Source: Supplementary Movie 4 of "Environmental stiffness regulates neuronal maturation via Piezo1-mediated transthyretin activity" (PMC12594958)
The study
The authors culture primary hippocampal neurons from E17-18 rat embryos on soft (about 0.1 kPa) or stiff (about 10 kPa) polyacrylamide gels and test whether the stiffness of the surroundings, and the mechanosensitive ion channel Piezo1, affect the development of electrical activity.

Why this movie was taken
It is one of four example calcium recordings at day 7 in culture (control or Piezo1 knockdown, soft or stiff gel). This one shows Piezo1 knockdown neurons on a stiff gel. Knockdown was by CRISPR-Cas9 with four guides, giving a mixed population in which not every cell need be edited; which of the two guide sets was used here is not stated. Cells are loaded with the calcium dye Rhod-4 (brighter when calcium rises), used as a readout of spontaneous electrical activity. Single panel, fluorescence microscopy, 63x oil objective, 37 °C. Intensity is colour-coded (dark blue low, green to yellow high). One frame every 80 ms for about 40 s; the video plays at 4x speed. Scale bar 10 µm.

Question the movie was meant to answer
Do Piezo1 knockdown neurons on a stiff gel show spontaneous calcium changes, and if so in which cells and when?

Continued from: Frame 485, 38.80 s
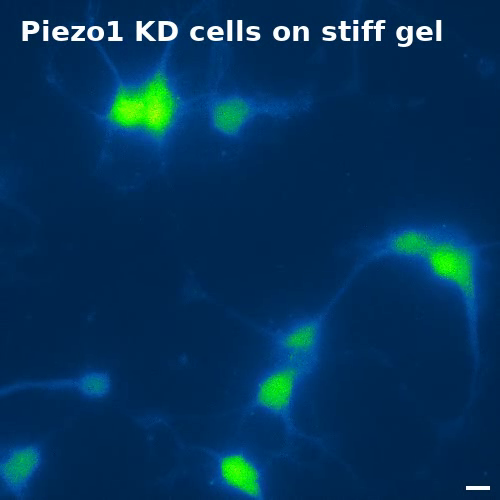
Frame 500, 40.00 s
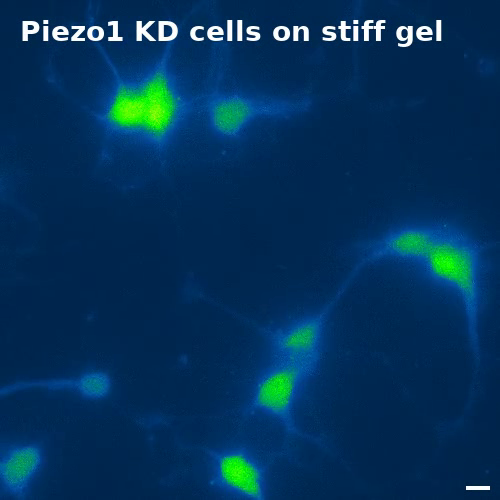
The recording closes with the network quiet. No neuron shows a new calcium rise between 38.80 and 40.00 s. In the outer cell of the touching pair, Rhod-4 drifts down across the soma and the base of its long process. Calcium extrusion is therefore outpacing entry, about 4.6 s after the eighth event. This pause is no evidence that firing has stopped, because its earlier intervals ran from about 3.2 to 7 s.

The partner and lower cluster neuron hold nearly steady without a step, the partner close to its starting level and the lower neuron slightly below its own. The inner cell of the brightest pair dims a little more after its last small event, and its companion continues the slow clearance that began with its single large one. The isolated neuron also declines, but is still well above its level at the start. That height is the residue of seven separate events, each arriving before the soma had cleared the last, so it does not require defective extrusion. The single-process neuron is now well below even its starting level, so it was probably still loaded with calcium from earlier firing when the recording began.

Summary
These neurons open voltage-gated calcium channels when they spike, then clear the calcium with pumps and exchangers. Rhod-4 therefore shows fast rises and slow decays, lasting about a second in the thinnest processes and several seconds in somata. The outer cell of the touching pair fires eight times, from about 1.6, 4.8, 8.3, 11.9, 18.8, 25.1, 29.3 and 35.4 s. Its partner follows in the first six, and the lower cluster neuron, last in order, in the first, second, third and fifth, so the followers drop out as the recording goes on. Other neurons fire on their own timing. The inner cell of the brightest pair fires eight times (about 3.0, 6.4, 9.8, 14.3, 17.7, 27.8, 33.2 and 36.8 s) and the isolated neuron seven times (11.4, 15.1, 19.0, 22.4, 27.3, 32.1 and 37.1 s). The single-process neuron fires at 2.8 and 7.8 s, and the outer brightest cell (10.2 s) and the dimmer neighbour (10.5 to 10.6 s) once each. The network is quiet at 40 s.

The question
Yes: most cells in this Piezo1 knockdown culture on stiff gel show spontaneous calcium changes. Eight of about eleven somata have clear transients: both touching cells, the lower cluster neuron, both cells of the brightest pair, the dimmer neighbour, the isolated neuron and the single-process neuron. The cell in the far corner drifts slowly without a step, and the two small cluster cells show only brief rises that crossing neurites or spilled light could explain. The study's companion control recording on stiff gel shows no comparable step in any soma, while its soft-gel recordings do, which fits a Piezo1-dependent restraint on activity. One field per condition cannot establish it, and this movie cannot show that the active cells lack Piezo1 or count their spikes.

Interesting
1. Neurons with no visible connection repeat at similar intervals. The outer touching cell, the inner brightest cell and the isolated neuron each often wait 3 to 5 s, yet their onsets rarely coincide. Each may be paced by its own slow afterhyperpolarization, which typically lasts 1 to 5 s in hippocampal CA1 neurons (PMC8730529), rather than by a common network drive. The timing is certain, the mechanism a guess. Patch recording with synaptic blockers, then with blockers of calcium-activated potassium channels, would test it.

2. The trio keeps its order but loses its members. The outer cell leads, its partner trails by about 0.05 to 0.2 s and the lower neuron by about 0.15 to 0.3 s. The lower neuron misses the fourth and sixth events, and both followers miss the last two, weaker ones. Synaptic depression, fewer spikes in the leader or hyperpolarized followers could explain it. Glutamate-receptor or gap-junction blockers and paired recordings would separate these.

3. In all eight events the fine distal branches of the outer cell reach half their rise about 0.1 s before its soma. Thin branches, with more membrane per volume, should fill faster, but spikes starting in that process would also fit. The lead is fairly certain, its cause is not. Faster imaging or a voltage dye would show where the spike begins.

